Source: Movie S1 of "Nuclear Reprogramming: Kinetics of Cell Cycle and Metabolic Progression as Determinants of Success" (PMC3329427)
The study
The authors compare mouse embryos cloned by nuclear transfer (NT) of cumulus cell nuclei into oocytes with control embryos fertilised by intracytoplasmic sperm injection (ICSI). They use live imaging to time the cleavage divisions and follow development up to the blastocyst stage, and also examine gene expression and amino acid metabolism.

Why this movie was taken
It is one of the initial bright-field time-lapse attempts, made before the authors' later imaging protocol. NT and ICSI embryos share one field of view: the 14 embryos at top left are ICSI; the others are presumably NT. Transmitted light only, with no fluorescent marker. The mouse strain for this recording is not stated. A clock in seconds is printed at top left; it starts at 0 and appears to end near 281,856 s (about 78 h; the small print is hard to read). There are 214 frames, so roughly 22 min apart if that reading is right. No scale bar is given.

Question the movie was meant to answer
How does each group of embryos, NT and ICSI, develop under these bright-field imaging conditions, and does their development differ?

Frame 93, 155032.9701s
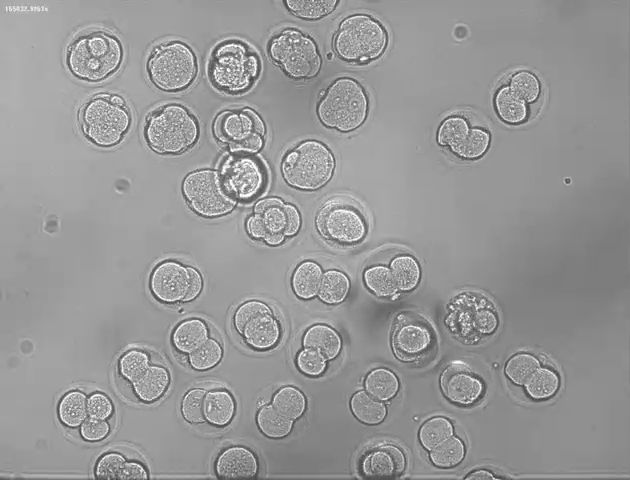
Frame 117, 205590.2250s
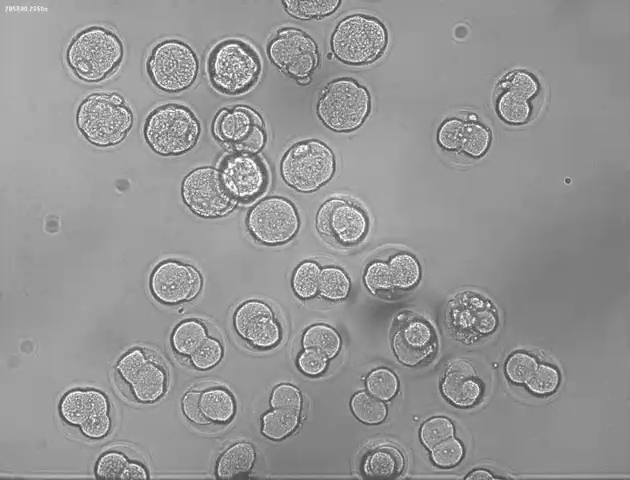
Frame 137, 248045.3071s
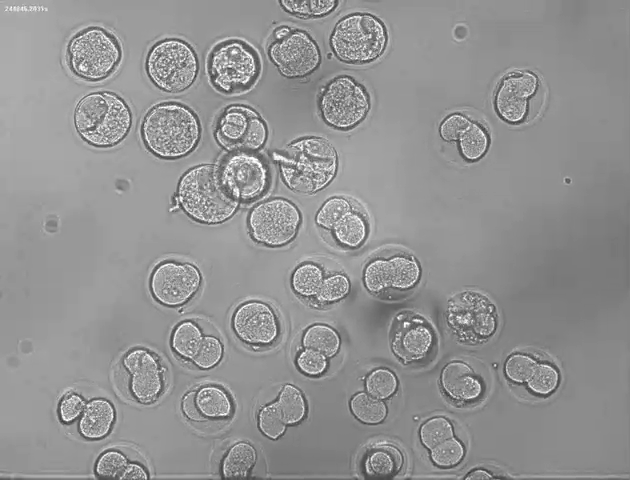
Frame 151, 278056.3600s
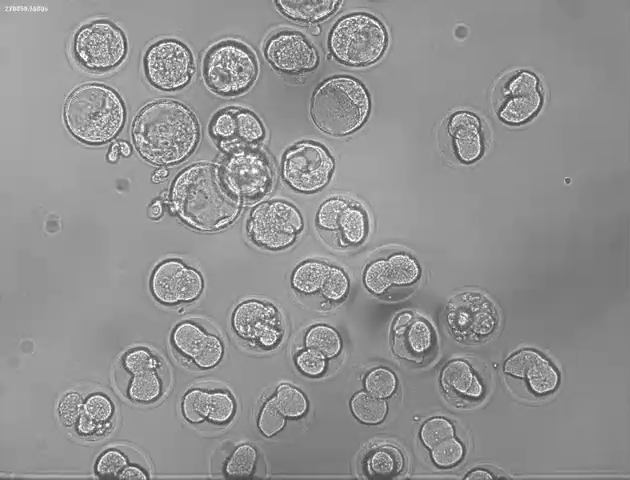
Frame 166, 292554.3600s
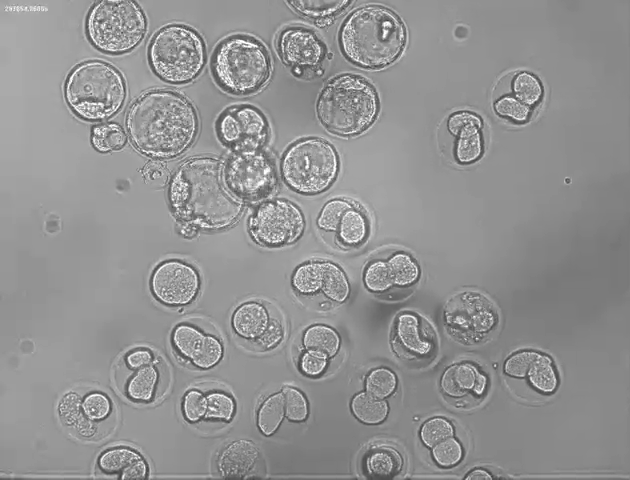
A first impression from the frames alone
Arrested two-cell embryos flatten together around the time the ICSI embryos compact, then separate again. Seen: with no extra cleavage, the below-left pair presses into a nearly single smooth outline by about frames 98-128, loosens, becomes almost spherical again around frames 165-166, then shows two parts. Other pairs also lose and regain their border. Most ICSI embryos compact at about frames 80-98. Known: in mouse, compaction needs E-cadherin and cortical actomyosin and can be partly independent of cell number. Inference: a maternal or cytoplasmic timer may raise contractility and adhesion in clones stuck at two cells. A counterexample in the same field is the ICSI embryo stalled at about four cells, which does not visibly flatten, so a general timer is not proven. Deterioration could also alter adhesion.

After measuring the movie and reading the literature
A few stalled clones flatten late, then die
Three of seventeen measured mouse embryos that stalled at two or three cells, presumed to be clones, pressed their cells together into a smoother outline about 4 to 17 hours after the typical fertilised embryo did, and in all three a cell broke down as the smooth state ended; the other fourteen never became lastingly smooth as pairs.

The molecular tests this idea needs (E-cadherin, myosin, a death marker) cannot be run on a bright-field movie, and the one test that could be run, clustering of flattening around ICSI compaction, came out against it.

Mouse blastomeres normally flatten together at the eight-cell stage. The first reader proposed that clones stalled at two cells flatten at the same time, as if a maternal timer ran without division. I traced 17 presumed clones and 8 ICSI embryos and measured the notches between cells. The method finds compaction in 8 of 8 ICSI embryos, seven first becoming smooth at frames 78-98 and one at 140. Frames are about 30 min apart.

The stalled embryos as a group do not follow: 8 of 17 have shallower notches at frames 80-98 (p=0.61) and 11 of 17 at 98-128 (p=0.16), unlike ICSI. Many keep a waist; others become angular and lose a clear border. The pair at lower right of the refractile embryo does not flatten; one cell slides over the other.

Three of 17 do flatten. The below-left pair is as smooth as a one-cell embryo by frames 125-131, reopens near 143, smooths again, and one cell breaks up from 171. The three-celled embryo loses borders from about 102 and forms a lobed mass by 122-131, never fully smooth; one cell lyses at 132-133 and the others show their waist again. A third pair is smooth at 124-148 and a cell lyses at 150, but it was already partly overlapped, so it is the weakest. Projected area speaks against one cell wholly hiding behind the other, though not against partial tilt. Separate cells reappear in the first two, which argues against fusion.

So the flattening is real but uncommon, and begins about 4 to 17 h after the median ICSI embryo. Each final smooth state ends in cell breakdown, though stalled embryos generally deteriorate later and I did not compare death times. Sporadic spreading in failing embryos and a late compaction programme in a subset both remain possible. A timer shared with ICSI embryos is not supported.

The later protocol switches to fluorescence before compaction, so no other movie tests this. The passages and figures read report arrest and fusion, not flattening. That morphogenesis can proceed with abnormal cell number is published (PMC8096435). What remains is a three-embryo description in one movie.

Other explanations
1. Delayed compaction programme without division, in a subset. For: B begins at frame 99, next to the last clean ICSI onset (98); reversibility; PMC8096435 shows morphogenesis proceeding whatever the cell number. Against: 14 of 17 do not do it, onsets are scattered. About 30%. A timer shared with ICSI: no group shift, about 5%.
2. Rotation into the optical axis. For: B and F began partly overlapped; it explains A. Against: areas in B (about 1,450 px) and F (about 1,320 px) exceed one half-volume cell (about 1,065 and 1,025 px); T lies in plane. The area test assumes equal cells and excludes full hiding, not partial tilt. About 10% for B, 20% for F, 2% for T.
3. Cell fusion (recorded by the paper in Figure 1B and, by its caption, S5). Against: separate cells reappear in B and T; F unclear. About 5%.
4. Tracing or focus artefact. Against: the same tracing finds 8 of 8 ICSI embryos and keeps L and O notched. About 3%.

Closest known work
Nearest: PMC8096435 (passages opened). Myh9/Myh10 double mutants: embryos failing all cleavages still begin trophectoderm differentiation and fluid accumulation on time; embryos with half the cell number were followed through compaction. Same: morphogenesis without normal cell number. Differs: not NT, not two-cell arrest under light.
PMC8982894 (passages opened): contractility matures with stage, not cell size. Differs: no arrested clones.
PMC11189297 (passages opened): TFAP2C, TEAD4 and active RHOA advance polarisation. Differs: early polarisation, not late flattening in arrest.
PMC4023938 (passages opened): division-blocked SCNT and ICSI embryos kept to 96 hpa; bright-field pictures not viewable here; passages read do not describe compaction.
What is left as new: an outline-level description of transient flattening in 3 of 17 presumed clones of one movie. Older work on compaction under cleavage or synthesis block is known to me only from memory and was not checked.

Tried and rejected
Threshold segmentations leaked into the zona and were replaced by radial outlines. Solidity agreed for B and T but was coarse: NT median 0.939 at frames 72-79 and 0.935 at 116-124, ICSI 0.945 to 0.964. The area of B's surviving cell was contaminated by debris (1,392-1,724 px) and was not used. Relative onset for K was rejected (irregular shape). Not measured: refractile embryos, embryos cut by the edge, the fragmented embryo, a crowded pair near it, and the reader's stalled four-cell ICSI embryo. Scoring was not blinded, and thresholds were chosen after seeing the data. NT identity is presumed from position; about 15 embryos sit in the upper-left cluster including one cut by the edge, so A may be ICSI.

